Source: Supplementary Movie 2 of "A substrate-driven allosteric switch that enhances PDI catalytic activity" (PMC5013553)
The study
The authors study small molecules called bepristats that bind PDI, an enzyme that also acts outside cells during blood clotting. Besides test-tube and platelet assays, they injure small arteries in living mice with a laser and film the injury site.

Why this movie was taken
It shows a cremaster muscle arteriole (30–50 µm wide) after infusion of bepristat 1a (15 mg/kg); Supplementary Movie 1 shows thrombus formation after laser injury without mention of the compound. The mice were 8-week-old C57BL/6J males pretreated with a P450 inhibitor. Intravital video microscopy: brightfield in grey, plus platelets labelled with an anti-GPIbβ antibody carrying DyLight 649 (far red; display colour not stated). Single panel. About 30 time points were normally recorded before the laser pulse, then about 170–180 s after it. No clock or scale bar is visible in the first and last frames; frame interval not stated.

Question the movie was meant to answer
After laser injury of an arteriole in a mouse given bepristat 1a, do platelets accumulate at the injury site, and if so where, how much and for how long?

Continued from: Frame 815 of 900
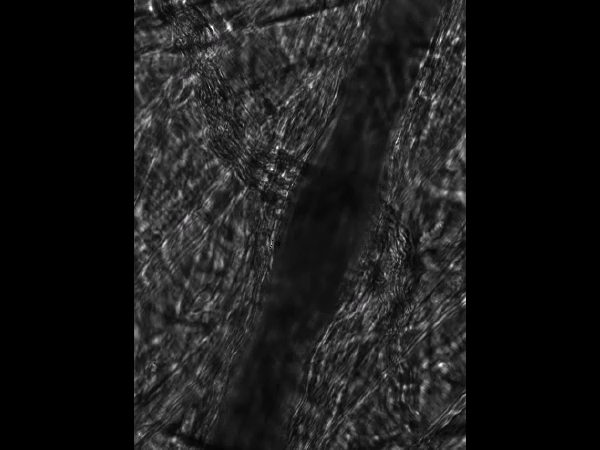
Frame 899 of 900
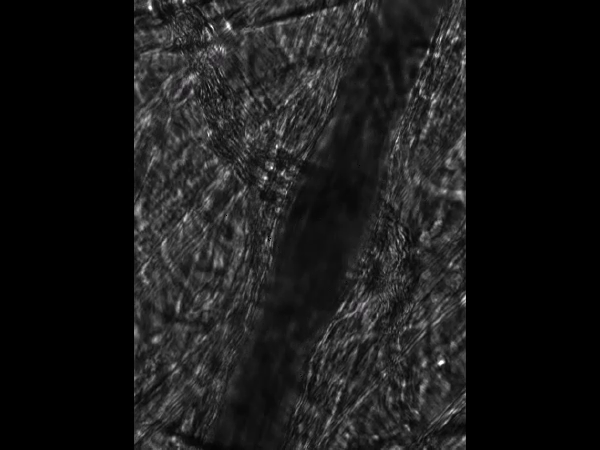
The arteriole ends the recording open and perfused, with no detectable platelets retained on its injured wall. No anti-GPIbβ aggregate forms through frame 899, the blood column keeps about the same width, and red cells still blur along the lumen. Upstream of the injury the lumen remains somewhat narrower than at the start, so relaxation there is incomplete. In the muscle beside the oblique vessel or nerve, the small dark spot fades while a thin dark line leading to it becomes clearer. Refocusing could do this, but so could red cells in a capillary.

In this vessel, then, platelets did accumulate despite bepristat 1a, but only from about frame 22 until frame 105, roughly a tenth of the time after injury. They adhered to one wall, formed a sizeable thrombus and left in two embolizations, with later contacts small and brief and no visible regrowth. Initial capture therefore worked, whereas stability failed. That fits PDI supporting αIIbβ3 activation or fibrin formation, but this single treated vessel cannot prove a drug effect.

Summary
Arteriolar endothelium normally keeps platelets resting; laser injury makes the wall adhesive, while smooth muscle sets lumen width. Times below are frames: about 175 s over the post-injury frames implies roughly 0.2 s each, if evenly spaced. No platelets had accumulated at frame 1. The field jumped between frames 17 and 19, and anti-GPIbβ signal first appeared by about frame 22, so the injury probably fell around then. By frame 43 platelets formed a bulging mass on one wall, whose core slid along it; a second cluster grew at the injury and joined it by frame 72. Total signal rose until about frame 79. The vessel meanwhile constricted markedly, to about a quarter of its starting width at the upstream end. The junction thinned, and the large mass detached between frames 87 and 88. The remaining platelets lengthened along the wall, then left as a second embolus, seen in transit downstream at frame 105 and gone by 107. The lumen widened mainly between frames 122 and 212, then stayed open to frame 899, the upstream end still narrower than at first. Only small, passing platelet patches followed. Flow probably drove the sliding and detachment, while weak platelet cohesion is the likely point of failure.

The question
Yes. With bepristat 1a present, platelets accumulated at the injury, almost entirely on one wall. At its largest the thrombus was about two starting vessel diameters long and filled much of the narrowed lumen (frames 43–87). It lasted from about frame 22 to 105, roughly 17 s on my estimate, with two-thirds of its signal lost at frames 87–88. Frames 107–899 show no lasting return. In Supplementary Movie 1, with no compound mentioned, platelets became detectable only around frame 115, grew to about three times the area by frame 540 and stayed to the end; with bepristat 2a (Supplementary Movie 3) only small patches formed at a visibly damaged wall. Bepristats are reported to impair platelet accumulation at vascular injury (PMC7601413). These are single vessels of different width, and display scaling may differ, so the contrast in stability is suggestive, not proof of a drug effect.

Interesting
1. Constriction reached well upstream of the thrombus, where washed-down platelet products could not easily act. All three vessels narrowed after injury: in Supplementary Movie 1 before any platelets were detectable, and with bepristat 2a almost without them. Wall damage or a conducted smooth-muscle signal is therefore likelier than platelet thromboxane. Test with platelet depletion, blockade of endothelial and smooth-muscle conduction, and diameter and calcium imaging on both sides.

2. The thrombus broke at its neck before the wall-attached lobes left, suggesting that platelet cohesion failed before wall adhesion. The sequence is clear, the mechanism a guess; reduced fibrin with frequent embolization is known from other mice after laser injury (PMC6899896). Test by imaging fibrin, P-selectin and active αIIbβ3 in many vehicle- and bepristat-treated injuries, scoring break position.

3. Blood cells became resolvable briefly at frame 83, just as the mass began its final slide. Flow may have stalled and its return pulled the thrombus away. Cells also became resolvable in the constricted bepristat 2a vessel, so constriction alone can slow flow this much. A slowdown is likely, its role in detachment weakly supported. Test with fast velocimetry of labelled red cells, blocking constriction to see whether embolization timing changes.

